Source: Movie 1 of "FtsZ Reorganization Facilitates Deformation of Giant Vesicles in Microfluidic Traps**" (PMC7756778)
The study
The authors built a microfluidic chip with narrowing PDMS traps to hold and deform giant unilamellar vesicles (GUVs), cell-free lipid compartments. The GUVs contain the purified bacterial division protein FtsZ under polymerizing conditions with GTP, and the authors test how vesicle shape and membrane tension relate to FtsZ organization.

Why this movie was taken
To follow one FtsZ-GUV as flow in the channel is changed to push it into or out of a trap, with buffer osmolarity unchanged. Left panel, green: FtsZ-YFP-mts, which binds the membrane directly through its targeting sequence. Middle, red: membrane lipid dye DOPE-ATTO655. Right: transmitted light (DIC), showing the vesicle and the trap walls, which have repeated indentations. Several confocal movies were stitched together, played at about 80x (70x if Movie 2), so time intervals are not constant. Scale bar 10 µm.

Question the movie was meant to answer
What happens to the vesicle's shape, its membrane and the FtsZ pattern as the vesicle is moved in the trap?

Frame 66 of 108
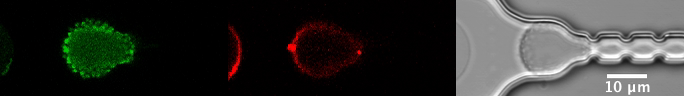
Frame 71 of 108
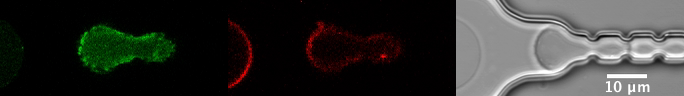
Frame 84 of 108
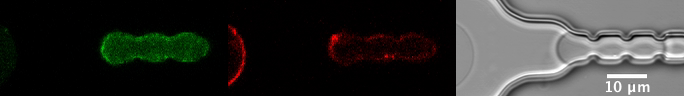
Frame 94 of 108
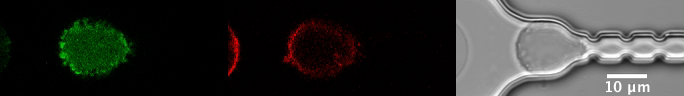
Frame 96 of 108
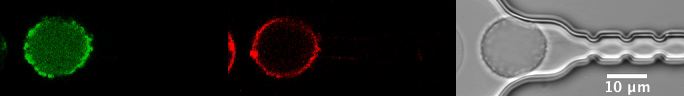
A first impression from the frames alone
Projections behave as if switched by a deformation threshold, not by wall contact or direction of motion. Seen: moulding into an egg or teardrop leaves FtsZ projections intact (66, 102). They flatten once the nose swells into the channel (71-77) and stay absent while the vesicle slides back at nearly constant length (84-93), then return when it shortens sharply (94). Inference: FtsZ bending may hold membrane outward only below a critical tension, so the vesicle could act as a rough tension gauge for the filament network. Tension was not measured, and FtsZ-independent wrinkling of slack membrane would obey the same geometry.

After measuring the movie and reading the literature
FtsZ vesicle bumps: no simple shape switch shown
When a lipid vesicle carrying the bacterial division protein FtsZ is squeezed into a channel its surface bumps disappear and they return on release, as its paper reports, but whether they go gradually or at a threshold is undecided, and in one other vesicle nearly the same shape could be bumpy or smooth.

The movies cannot settle the claim tested here, that FtsZ projections obey a deformation threshold. The main-movie unloading jumps in one frame, tension was not measured, and splice times are unknown. The loading test, run on three ramps in two vesicles, is mixed: smooth loss fits better in two, a step in one.

FtsZ, the bacterial division protein, bends slack membrane into small cones. In the main vesicle these survive moulding into a teardrop (frames 66-69), are gone by 74-92 and are back at 94. The rear cap, off the channel walls, flattens as well, from 0.72 to 0.25 px of outline roughness, so wall contact is not the main cause. Frame 70 is still beaded with its nose in the channel, frames 71-73 are intermediate, and elongated frames 31-56 keep fine rear spikes.

With the paper's trap height, vesicle volume is constant to 2.5% while apparent spare area falls from about 18% to zero. The smooth backward slide occurs at constant length and near-zero spare area, so it adds little evidence about direction. This suits a membrane store that is emptied and refilled, but the area depends on an assumed height.

A shape-only switch has trouble in Movie 2. One vesicle is smooth in 5 of 5 frames (30-34) and beaded in 4 of 4 (48-50 and 64), though outlines overlap by 0.92-0.93, near the 0.93-0.94 between neighbouring beaded frames. The beaded frames include one during loading, so direction alone does not explain it. They also differ in that a small neighbour vesicle touches the smooth ones only. Recent history, tension from the neighbour or flow all remain possible. A switch set by tension rather than shape is therefore still open, at about 25%. Spare area need not be used up either: frames 30-35 are smooth below the later maximum area.

The biology is already in the source paper: reversible cycling, tension as driver, protrusions as an area store, and relaxation of about 1 and 1.4 minutes. Its controls without membrane-bound FtsZ form tubules, not cones, against plain wrinkling. The nearest other paper opened reports that external FtsZ makes cones on deflated but not clearly on tense vesicles, including a low-GTPase mutant.

What is left beyond print is small: one vesicle whose rim state is not fixed by its shape. A timed recording with slow loading and unloading, no neighbour, and a tension readout would decide between lag, hysteresis and a tension switch.

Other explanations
1. Critical-tension switch (reader's idea): about 25%. For: step-like Movie 2 ramp 60-70 and main-movie rear measures that do not separate the models. Against a switch set by shape: matched Movie 2 shapes with opposite states. A tension switch survives, because tension may differ at equal shape: in the smooth frames 30-34 the small neighbour vesicle touches the nose, in beaded 48-50 and 64 it does not. Neighbour contact, flow and history are confounded.
2. Direction of motion as the control: about 5%. Beaded matched frames occur both backing out (48-50) and pushing in (64), so direction alone is not sufficient.
3. FtsZ-independent wrinkling: about 5%. Against: controls lacking FtsZ or its anchor form tubules, not cones (Fig 2h, S11b). No such control among the movies.
4. Wall contact: under 5% as main cause; the rear cap, off the channel walls, also flattens.
5. Focus or splices: about 5%. Focus changes at 30-31, so 1-30 were not used. Splices cannot be located and may hide time at 93-94, 102-103 and Movie 2 47-51.

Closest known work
Nearest: PMC7756778 (source, opened): same bumps, reversibility, tension explanation, area store and relaxation times. Left as new: only the frame-level curve and the mismatch of rim state at nearly equal shape in one Movie 2 vesicle.
PMC8175707 (opened at passages): external FtsZ does not clearly deform tense GUVs but makes inward cones on deflated ones, also with low-GTPase T108A. Differs: outside, no cycling.
PMC6345803 (opened at passages): septins make spikes on unstretched GUVs; about 2% apparent area loss at fixed tension in micropipettes. Different protein.
PMC4455092 (search opening only): simulations, tension alters BAR protein assembly.

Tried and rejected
My earlier headline that bumps fade gradually: withdrawn, since the added test favoured a step in 1 of 3 ramps. My earlier statement that direction matters in Movie 2: withdrawn, as frame 64 is beaded while loading. Axisymmetric volume halved on elongation; replaced by the 13 µm model. DIC texture: uninformative, no bump-related difference (15-16 both beaded and smooth). First Movie 2 lengths were truncated; redone (25, 31). The a check roughness values are kept; in touching frames the nose was cut, so only the rear cap is used for the matched comparison.

